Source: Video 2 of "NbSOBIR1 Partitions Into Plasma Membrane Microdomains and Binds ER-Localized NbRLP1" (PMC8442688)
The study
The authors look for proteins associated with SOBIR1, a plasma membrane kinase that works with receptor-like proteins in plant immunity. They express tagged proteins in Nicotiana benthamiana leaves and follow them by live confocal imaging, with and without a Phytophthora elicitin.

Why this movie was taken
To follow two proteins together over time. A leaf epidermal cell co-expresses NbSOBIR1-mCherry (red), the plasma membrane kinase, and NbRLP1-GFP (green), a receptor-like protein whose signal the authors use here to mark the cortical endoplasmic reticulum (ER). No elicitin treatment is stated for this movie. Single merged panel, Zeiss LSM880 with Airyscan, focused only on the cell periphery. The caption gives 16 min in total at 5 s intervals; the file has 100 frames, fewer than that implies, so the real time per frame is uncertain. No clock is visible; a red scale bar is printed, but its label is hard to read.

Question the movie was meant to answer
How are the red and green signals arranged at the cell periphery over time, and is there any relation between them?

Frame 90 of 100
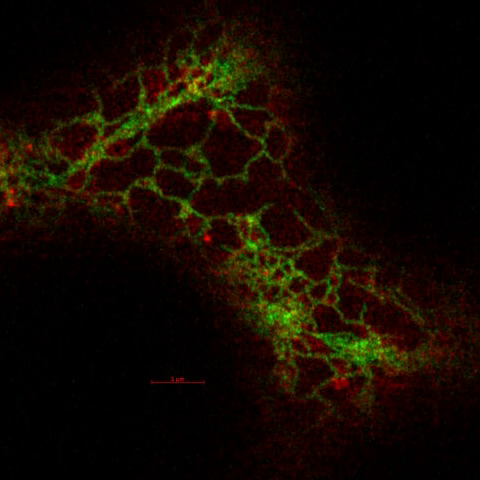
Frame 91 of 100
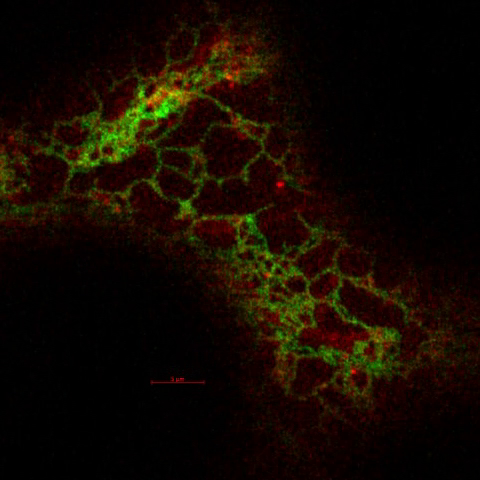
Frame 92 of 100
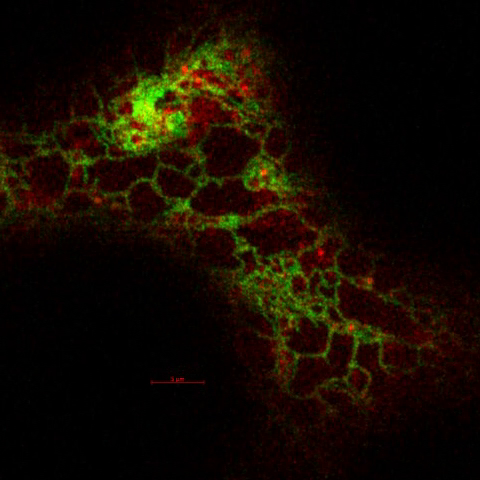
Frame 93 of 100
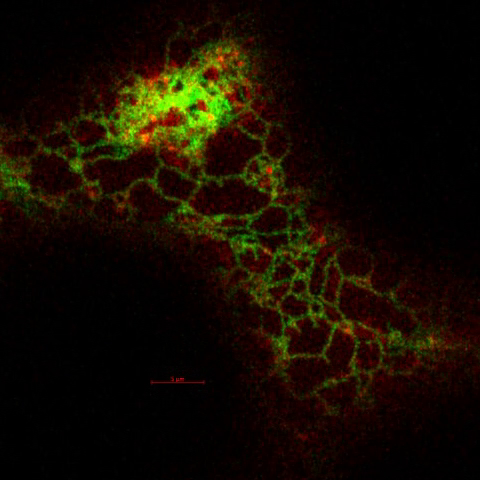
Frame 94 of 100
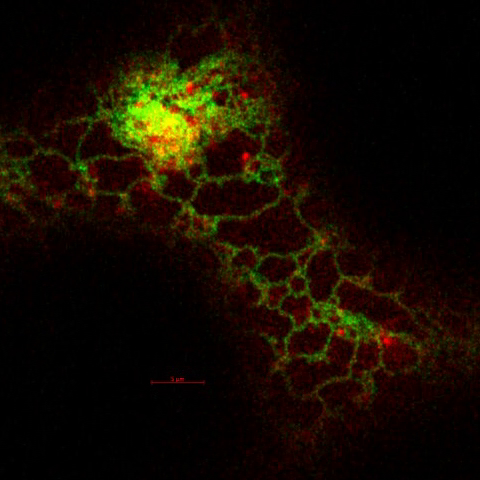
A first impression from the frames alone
An ER basket appears around a single kinase spot, then loosens as the spot appears to leave. Frames: at 91 a bright spot lies in an open mesh and no cluster is present at the later site. At 92 a compact ER cluster about 2-3 µm across encloses a similar spot. At 93 it opens into small rings with a spot still inside. At 94 a spot lies about 2.5 µm away at a mesh edge and the cluster is looser. Inference: a passing compartment may draw ER tubules around itself, or local ER may trap it. Spot identity between frames is not certain.

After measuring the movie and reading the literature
Kinase spot and ER cluster: order not resolved
A bright kinase spot and a knot of internal membrane do turn up together once in a leaf cell, but the red and green images are about half a frame apart and most such knots form with no bright spot nearby, so the movie does not show that the spot gathered the membrane.

The endoplasmic reticulum (ER) of a plant cell is a moving mesh with small compartments among its tubules. The first reader saw an ER basket form around one SOBIR1 spot, then loosen as the spot left. As a picture it holds, for one event in one cell. A spot stands 17-20 times above noise in 4 of 4 frames, and green at the site jumps from 15 to 70 between frames 91 and 92, then falls to 53, 45 and 25.

The order is not resolved. In 2 of 2 two-colour movies, red matches green of the same frame and of the next frame equally well, but not the previous one; a simulated simultaneous channel is symmetric. Movie 4 shows the channels separately, so display mixing is not the cause. Red is about half a frame late, probably from sequential scanning, which the Methods passage does not state. Red 91 therefore falls between a green image without the cluster and one with it.

The offset also makes a false rule. Over frames 1-86, ER seems to follow spots (8.2, 95% 4.3 to 12.5); centred on the true timing the figure is 2.5 (-1.1 to 5.9). Of 16 abrupt ER cluster onsets, 4 have a spot nearby in the preceding red image and 9 have none in either adjacent one. Of 12 spots in sparse ER before frame 87, 1 was followed by dense ER. Movie 4 shows no significant excess after strict matching (p = 0.16-0.29).

Some results go the other way. With all frames included, ER rises more at spots than at matched places (9.1 vs 4.0), though that includes the large late wave; without it, 6.2 vs 4.3 (p = 0.067). Spots are more frequent at onset than three or four frames earlier (4-5 vs 0 of 16). The cluster also stays almost still while the spot moves 28 px, which speaks against the two simply riding together and leaves brief trapping open, if it is one spot; linking is only 39 of 128.

The likeliest account, untested as a cause, is that a streaming wave brings both bunched ER and spots to the cortex: spot number follows whole-cell green (r = 0.85) and a large ER mass grows beside the site.

The source paper already reports spots surrounded by ER junctions and coupled to ER remodelling, and plant endosomes are known to stay with ER. What remains is a caution: spot-ER order within one frame cannot be read from these two movies. Faster, simultaneous two-colour imaging with compartment markers would test trapping.

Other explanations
1) Existing or arriving ER briefly traps a moving spot, about 20%. For: cluster nearly still, spot steps only 0.6 um from 92 to 93, then 2.7 um; spots occupy clusters more than chance. Against: the hold is one interval, identity uncertain, no slowing measured across spots.
2) The spot recruits ER tubules, about 7%. For: 3 of the 5 sharpest onsets have a spot in the preceding red image, and the all-frame rise exceeds controls. Against: only 2 of those 5 lie outside the large mass and one of the 2 is this event; of 12 spots in sparse ER in frames 1-86, 1 was followed by dense ER (4 of 20 over all frames); frames 1-86 rise 6.2 vs 4.3, p = 0.067; Movie 4 p = 0.16-0.29.
3) Focus change or cytoplasm entering the focal plane, about 8% alone. For: hazy red and green rise together in 92. Against: neighbouring tubules stay sharp.
4) Noise, bleed-through or compression for the spots: rejected; spots 91 and 94 have core green of 6 and 8.

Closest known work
Nearest: PMC8442688 (source, opened): same movie; spots surrounded by and moving with ER; proposes that ER remodelling governs spots, not that a spot gathers ER. PMC4860783 (opened): in plant leaf cells over 85% of RabF2a and over 75% of RabA1g endosomes stay continuously with ER, a subpopulation moves between tubules, and ER clusters coincide with endosome clusters when YFP-RHD3 is overexpressed; it uses identified endosome markers and the passages read show no basket forming round one spot. PMC7094074 (opened in passages): streaming ER forms dense reticulate strands at up to 1.35 um/s. PMC4658086 (search abstract only): channel-switch delays impede reading of fast trafficking. Left as new: only a caution about timing in these two movies.

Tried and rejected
Noise as the source of the spots. 'ER follows spot': significant (8.2 units) until the channel timing was measured and corrected. My first wording that spot 91 is 'already inside' the cluster after correction: withdrawn, since red 91 lies between the two green images. Literal co-transport of this cluster and spot: not supported by the centroids. Movie 4: first a significant rise and fall (p below 0.01), lost after matching controls for long-term ER level and dropping green-rich spots; the sample fell from 412 to 145-161, so a small effect could be missed. Cannot be run here: faster or simultaneous imaging, compartment markers, spot identity.

